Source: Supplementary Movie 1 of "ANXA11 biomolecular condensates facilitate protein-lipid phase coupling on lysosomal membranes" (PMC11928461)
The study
The authors use purified proteins, artificial lipid vesicles and cultured human cells to ask how the physical state of ANXA11, a protein that links RNA-protein granules to lysosomes, relates to the state of the membrane lipids it binds. ANXA11 has a mostly disordered N-terminal low complexity domain and a structured C-terminal annexin repeat domain.

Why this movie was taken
It belongs to the first characterisation of the protein by itself in solution. No cells are filmed, and no vesicles are mentioned for this movie. The sample is 50 µM recombinant full-length ANXA11 labelled with the dye Alexa Fluor 647, incubated at 37°C and imaged by time-lapse confocal microscopy. Magenta is presumably the labelled protein. The inset at top right enlarges the boxed region. The printed clock runs from 0 to 1390 s over 279 frames, so about 5 s per frame. Scale bar 10 µm; the bars in the main view and inset appear to mark the same length.

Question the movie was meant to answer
How is the labelled protein distributed in solution at 37°C, and does this change over time?

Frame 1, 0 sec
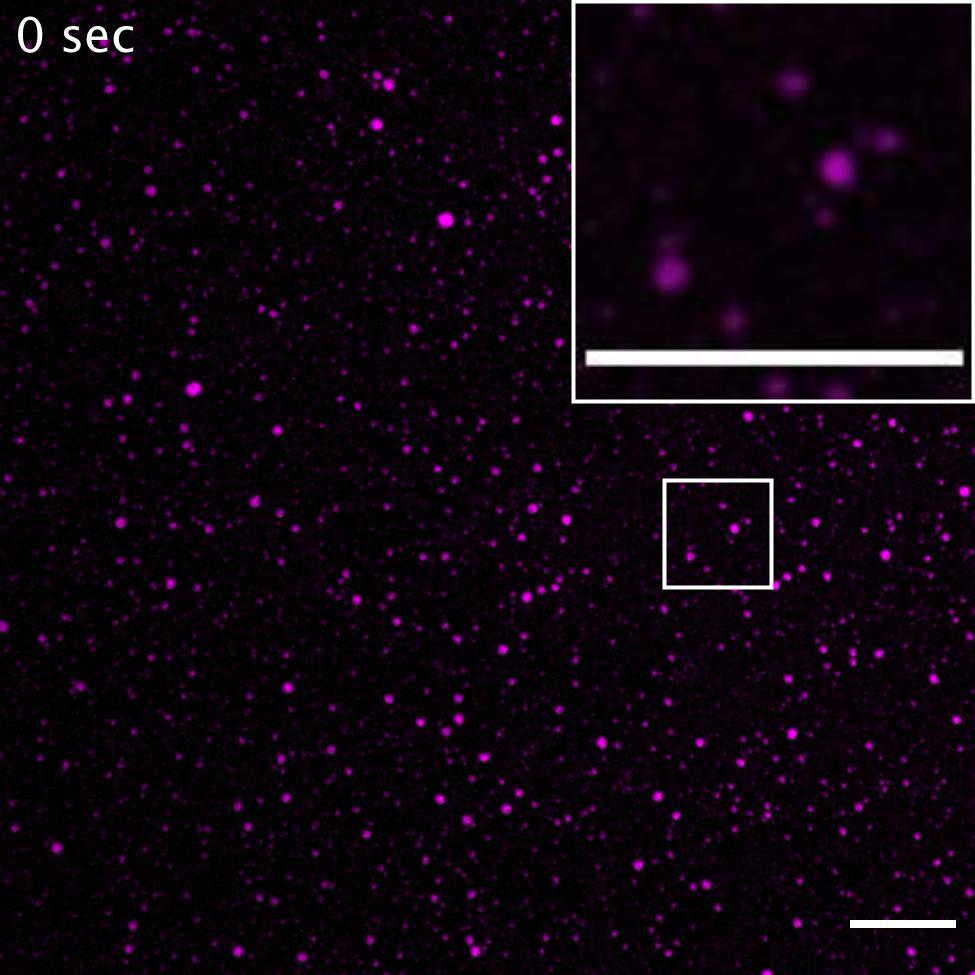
ANXA11 has already come out of uniform solution at clock zero and gathered into hundreds of small, dense assemblies, so condensation began before imaging started. In cells, ANXA11 is known to tether RNA-protein granules to lysosomes. Its disordered N-terminal domain engages the granule through many weak, reversible contacts, and its annexin repeats bind acidic membrane lipids when calcium is present. Here the protein is on its own at 50 µM and 37°C, with no cells and no mention of vesicles, so the movie tests what ANXA11's self-association alone can do.

Alexa 647-labelled protein concentrates in scattered puncta, most well under 1 µm and a few slightly over 1 µm, while the surrounding solution is dim. That contrast fits a protein-rich phase coexisting with a dilute one, probably driven by the low complexity domain, although this frame cannot assign the domain. The larger assemblies look round, as surface tension would make a liquid droplet, but at sizes near the resolution limit compact aggregates would look round too. The many small, separate bodies suggest an early stage, with little coarsening so far. What the assemblies do when they meet, fusing and rounding up or sticking as clusters, should tell whether they are liquid.

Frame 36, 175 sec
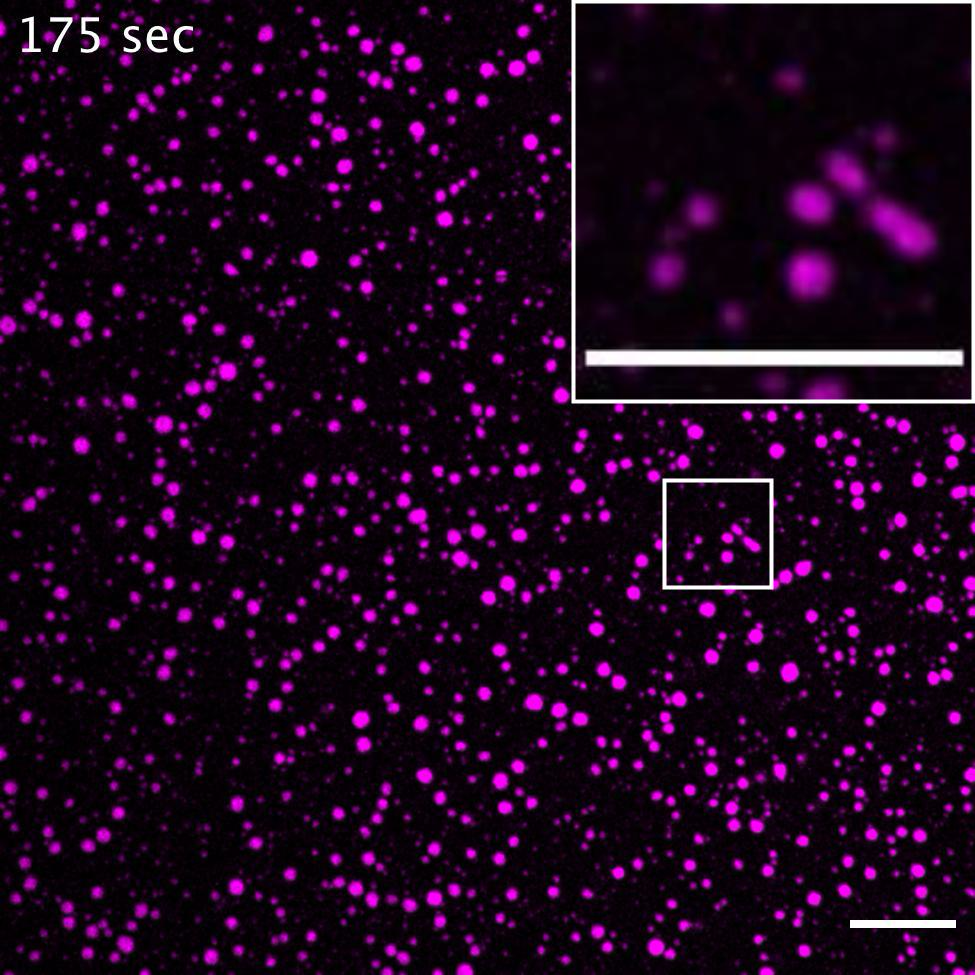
ANXA11 condensates are building up in the imaged plane, mainly because ready-made bodies arrive, with a smaller contribution from growth of those already there. The area covered by dense protein rises from about 1% to 8%, and about half of the area at 175 s lies where no body was detected in the first minute. In the enlarged region, a spot empty at 30 s holds a body about 1 µm wide 5 s later, far too abrupt for growth in place. It then stays put and widens to about 1.2 µm by 125 s. Across the field, undisturbed bodies also gain typically 20–30% in area, so some dissolved protein or tiny droplets probably still join them, or they spread on the glass. The dense phase is probably forming in the solution above, then sinking and sticking, so the small, sparse bodies at clock zero need not mean condensation was at an early stage, as I suggested.

One arrival at 105 s is already elongated, almost 2 µm long, and is still not round 60 s later. A freely flowing droplet this small would usually relax within seconds, so this may be two adhering condensates that are very viscous or gel-like, although pinning to the glass could also stop rounding.

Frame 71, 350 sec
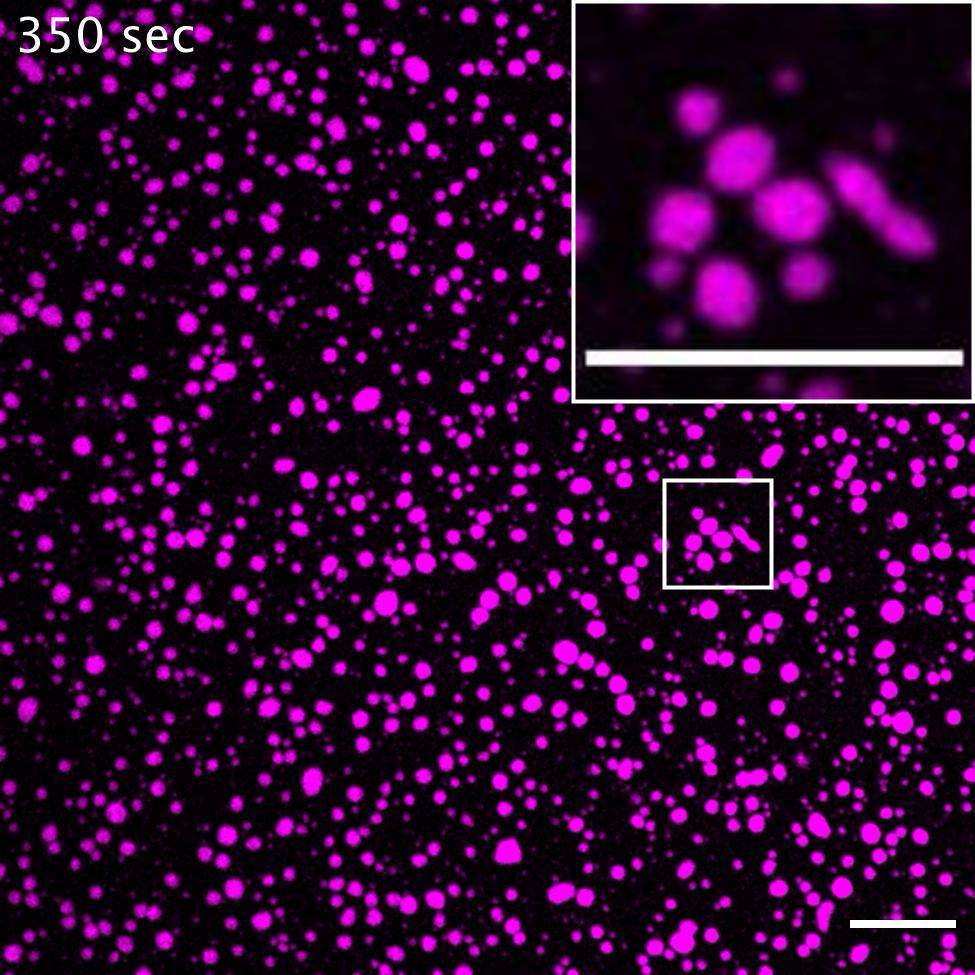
ANXA11 condensates now appear to merge on contact as well as accumulate. In the enlarged region, a body about 1 µm wide is replaced between 260 and 290 s by a smooth one nearly 2 µm wide, off-centre from the original, and two touching neighbours give way to a single round body. Probably an incoming condensate fused with what was already attached, although one landing over another could look similar. Further bodies arrive by 290, 320 and 350 s, while isolated neighbours barely grow, so delivery from solution still dominates.

The elongated body joins a neighbour by 235 s into a rod almost 4 µm long, which remains unrounded at 350 s. Since other contacts yield near-round shapes within 30 s, the condensates seem at least partly liquid. That weakens my gel-like reading: adhesion to the glass may hold the rod's shape, though older condensates could also have stiffened. Across the field, larger round bodies coexist with doublets and irregular ones, so merging is often incomplete.

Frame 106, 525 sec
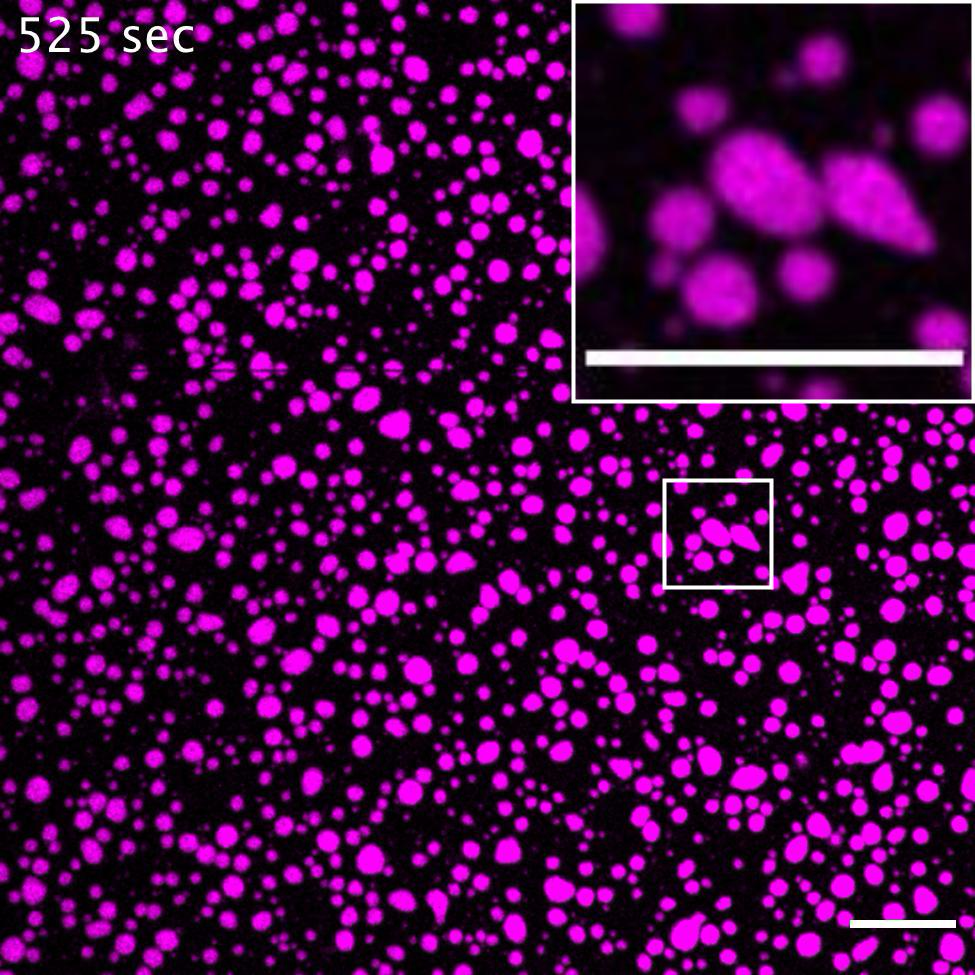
ANXA11 condensates now clearly coalesce, while fresh material keeps enlarging some of them until they meet. In the enlarged region two bodies sit almost touching from 350 to 475 s, form a peanut at 480 s and are a smooth ellipsoid about 3.5 µm long by 485 s, so the material flows within 5–10 s once a bridge opens. The footprint exceeds the partners' by only 10–15%, so a third condensate need not have bridged them, although slight swelling from 470 s hints that a small arrival closed the gap. The rod behaves differently: from about 485 s one end broadens steadily into a teardrop, gaining about 60% in area by 525 s, while the narrow tip stays put. That gain probably comes from a condensate draining in from outside the plane. The ellipsoid has not rounded further by 525 s, which, with the fixed tip, favours adhesion to the glass holding the outlines, although high viscosity could contribute.

Undisturbed condensates scarcely change size, arguing against much growth from dissolved protein or transfer between droplets. A few enlarge in steps instead: one small round body gains about half again in area between 510 and 520 s, as expected if another lands on it. Across the field, bodies are larger and often oval or irregular, as expected from landing and merging on a sticky surface.

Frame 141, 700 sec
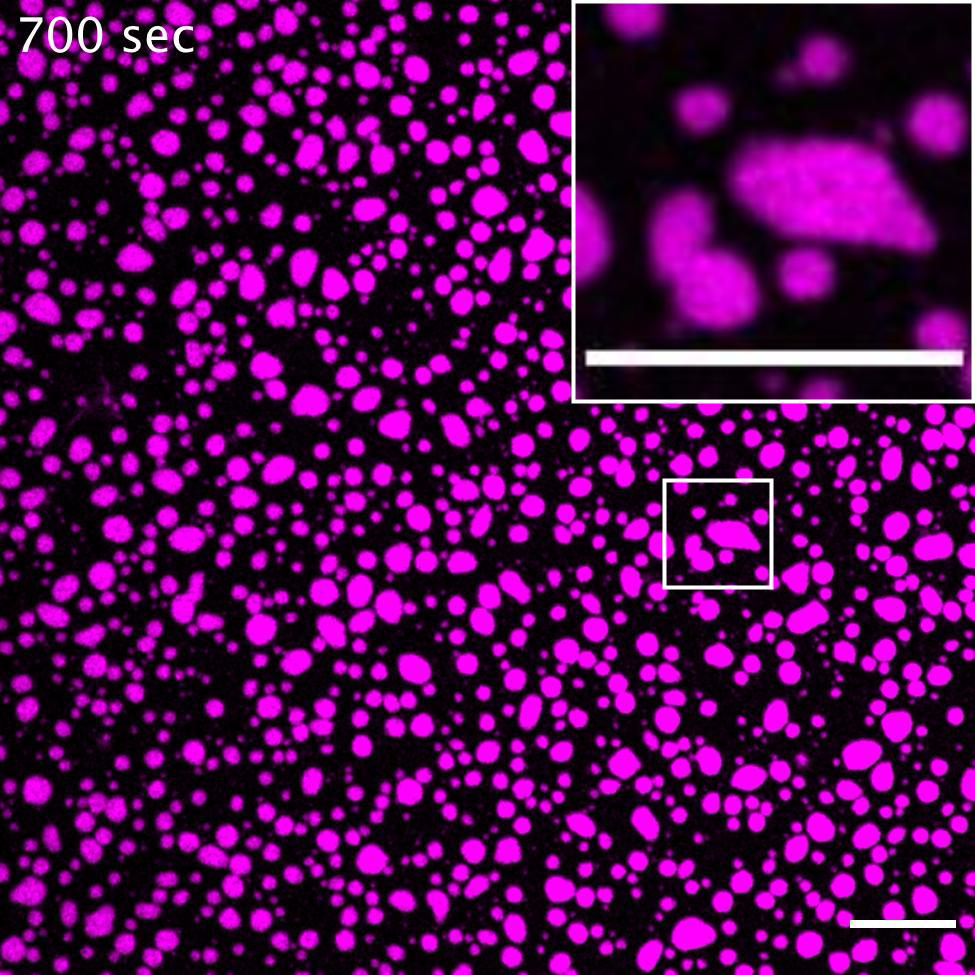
ANXA11 condensates keep coarsening by fusing with neighbours, and the merged bodies then relax slowly, like viscous liquid on a sticky surface. In the enlarged region, the teardrop keeps broadening after 525 s until it meets the ellipsoid. A neck opens by about 540 s, the two are one body with a notch by 555 s, and the notch has nearly smoothed out by 585 s. The blunt end then draws in by about 0.5 µm, mostly by 610 s, while the pointed tip stays put. Surface tension is therefore still reshaping the condensate, but part of its edge is probably pinned to the glass.

A round body also absorbs its tiny neighbour by 610 s, turning pear-shaped, then more oval. By 700 s a neck joins it to another body it had sat beside for about 90 s. No landing is visible in the plane there, so mergers may not always need a fresh arrival, although the teardrop's did follow its own growth. Small isolated condensates, even one close to the large body, change little in area, which still favours coalescence over protein transfer through solution.

A faint, branched labelled structure, traceable since about 180 s, is now plain among the droplets and has brightened steadily while the solution beside it has not. It is probably not liquid, because its thin arms do not round up.

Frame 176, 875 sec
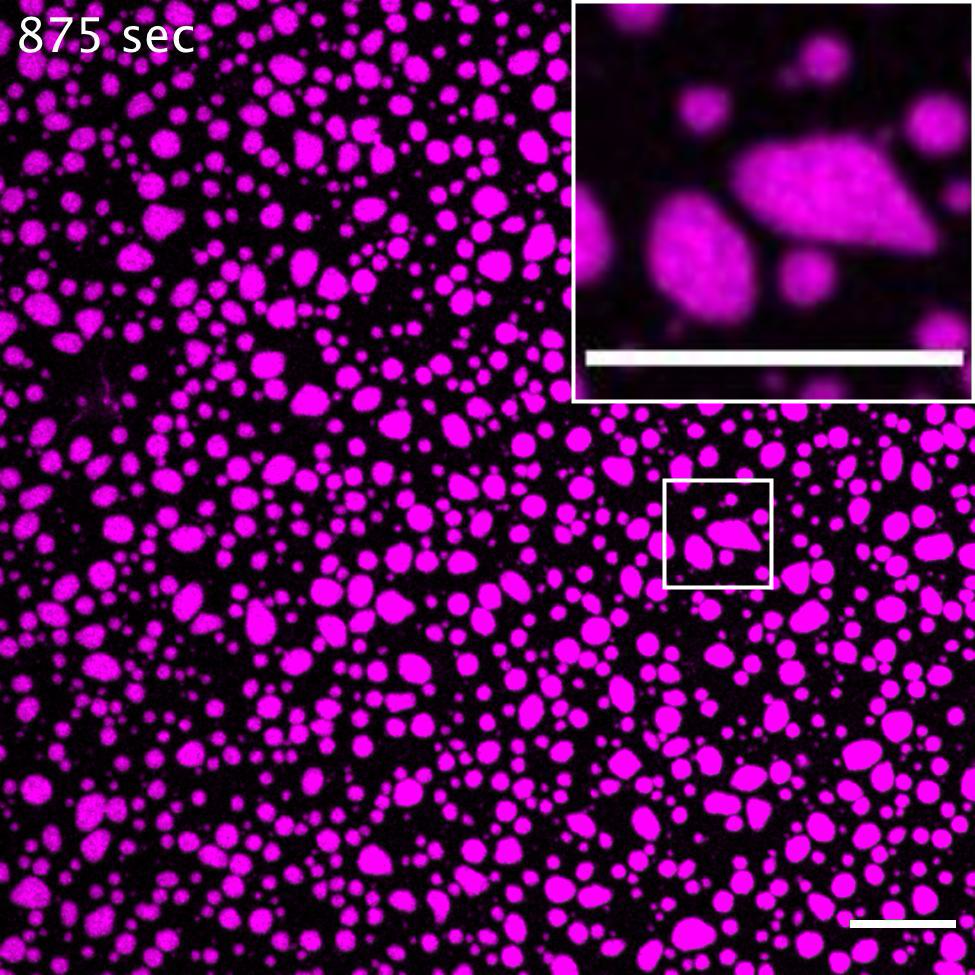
ANXA11 condensates still flow quickly once joined, but then settle into shapes short of round. In the enlarged region, the pair linked by a neck at 700 s is one smooth oval by 730 s, about 3.5 µm long, covering roughly the partners' combined footprint. It then barely changes through 875 s. Surface tension can fill the sharply curved neck, where it pulls hardest, while the weaker pull on a gentle oval probably cannot free an edge stuck to the glass. The large body fits this too: its flanks smooth slightly but its pointed tip persists. Because new fusions remain fast, stiffening of the whole population looks less likely, though slow ageing is not excluded.

Elsewhere, clusters of neighbours give way to single oval or triangular bodies. Only one small condensate appears in the enlarged region, by 760 s, so arrivals seem to be slowing there. The small round one between the two large bodies neither fuses nor shrinks: proximity without contact is not enough.

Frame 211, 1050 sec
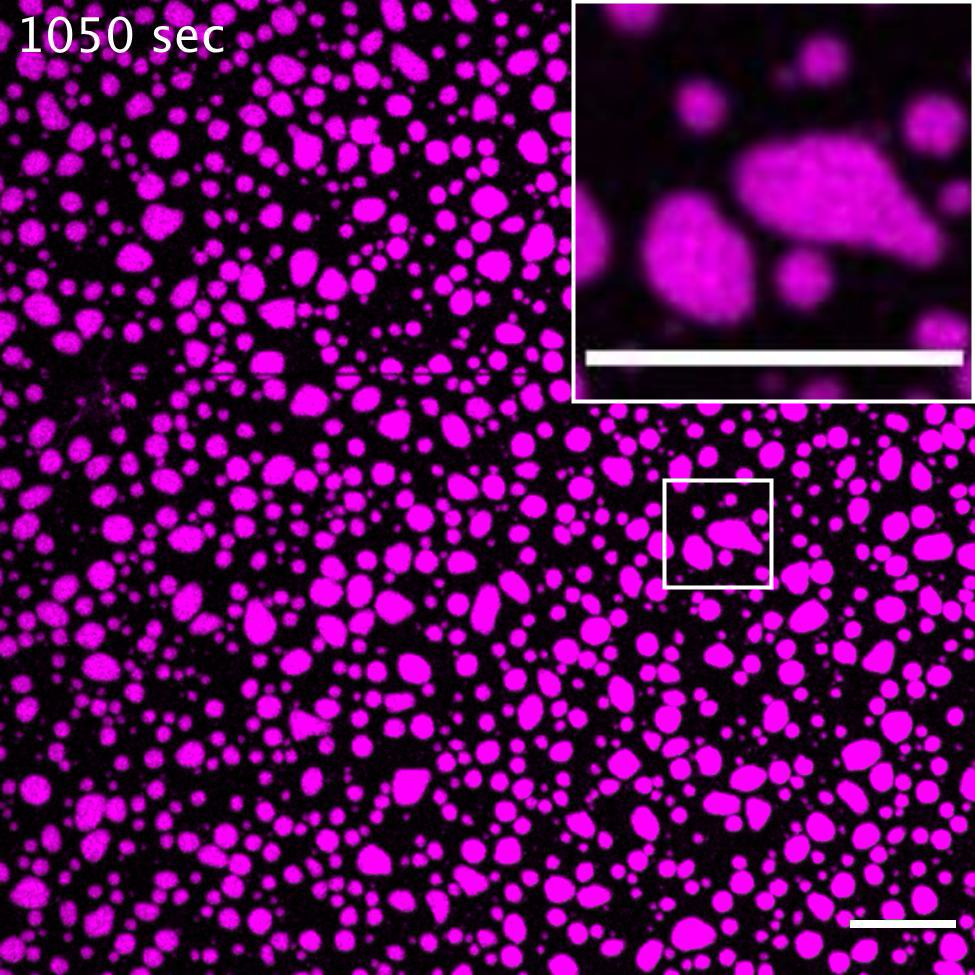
ANXA11 condensates are now mostly static, with occasional arrivals and fusions still coarsening some of them. In the enlarged region, the large body's pointed tip, unchanged at 905 s, carries a rounded knob by 935 s that extends beyond the old outline. A small condensate probably landed there and joined; bulging of the tip itself is less likely because the rest of the body hardly shifts and its total area rises by about 6%. The sharp notch beside the knob softens by 990 s, but a shallow concavity remains at 1050 s. The material therefore still flows, and incoming droplets can move an edge that surface tension alone left in place. The incomplete smoothing could reflect pinning to the glass or slow stiffening.

The oval and the small round body next to it nearly keep their size and shape. Elsewhere about a dozen touching pairs or clusters become single elongated or angular bodies, but only a handful of new condensates land on bare surface, so the suspension above has probably nearly emptied. Most condensates hold their places, suggesting that further coarsening is limited by how rarely attached droplets make contact.

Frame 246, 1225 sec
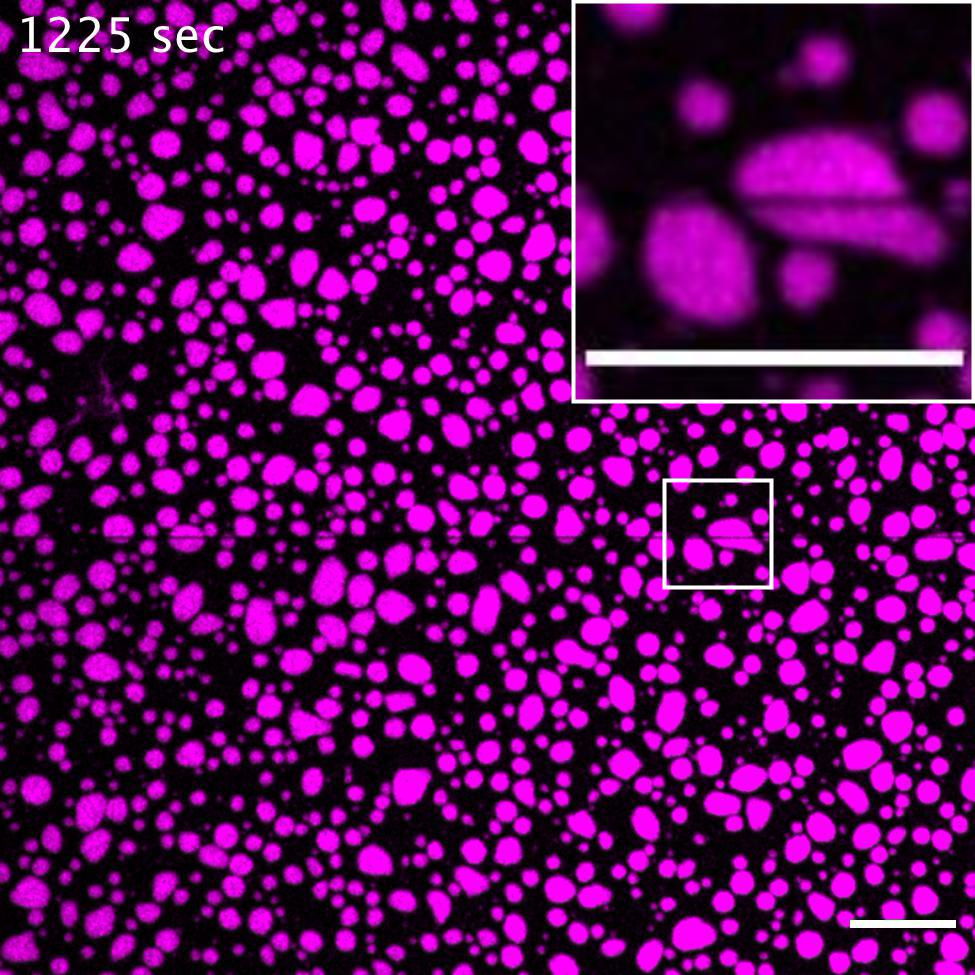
ANXA11 condensates now coarsen slowly, by fusing with touching neighbours and hardly at all by new arrivals. Across the field, about a dozen pairs or three-body clusters become single elongated or triangular bodies, while only a few condensates land on bare surface and the covered area stays near 35%. At least some condensates can therefore still merge about 20 minutes into the recording, so the population has not set solid as a whole, though individual condensates may have stiffened.

In the enlarged region, the large body, the oval and the small round body between them keep their positions and essentially their outlines, and the shallow concavity beside the added knob persists through 1225 s. The dark band across the large body is a scan-line artefact, not fission: it sits elsewhere at other times. The persistent concavity still fits either pinning to the glass or slow ageing, and shape alone cannot separate them. Small condensates survive close to much larger ones without visibly shrinking, so protein transfer through solution appears negligible here, and contact probably still limits coarsening.

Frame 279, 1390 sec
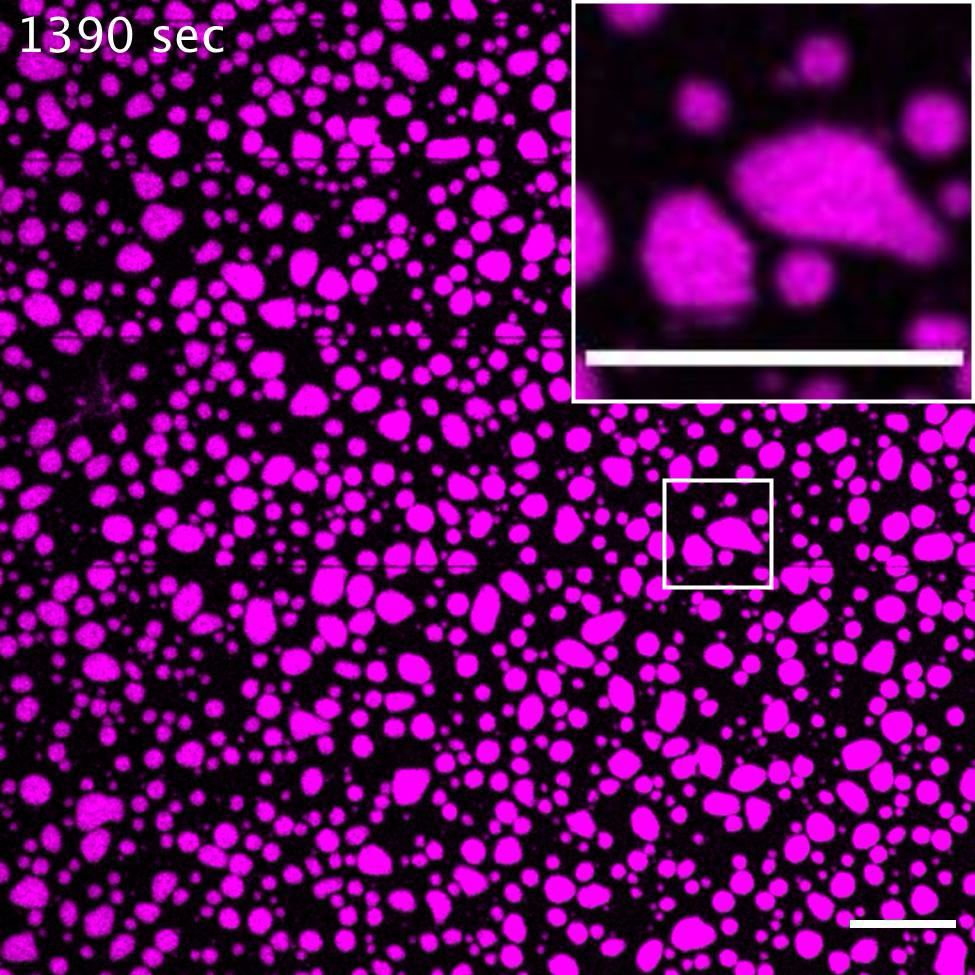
ANXA11 condensates end the recording as a crowded layer of mostly immobile droplets, some of which can still fuse. Across the field, about ten close pairs or clusters present at 1225 s have become single elongated or enlarged bodies by 1390 s, so fusion goes on at much the same slow pace although arrivals have all but ended. Some of the protein phase therefore still flows after 23 minutes at 37°C.

In the enlarged region, the large tapered body, the oval and the small round body keep their outlines; the oval's flattened end at 1390 s is a scan-line artefact. Unrelaxed tapers and ovals still fit either pinning to the glass or slow stiffening, and photobleaching recovery would be needed to separate these. The branched structure has kept brightening to the end, so it is still gaining labelled protein while the droplets beside it hold their size. It may be a fibrous assembly, or a contaminant that binds the protein.

Overall, the labelled ANXA11 sits in dense bodies that accumulate, coalesce and then largely hold their places. Its own self-association probably suffices for this under these conditions, with neither cells nor, apparently, membranes required, as earlier work with the purified full-length protein also found [PMC6890474].

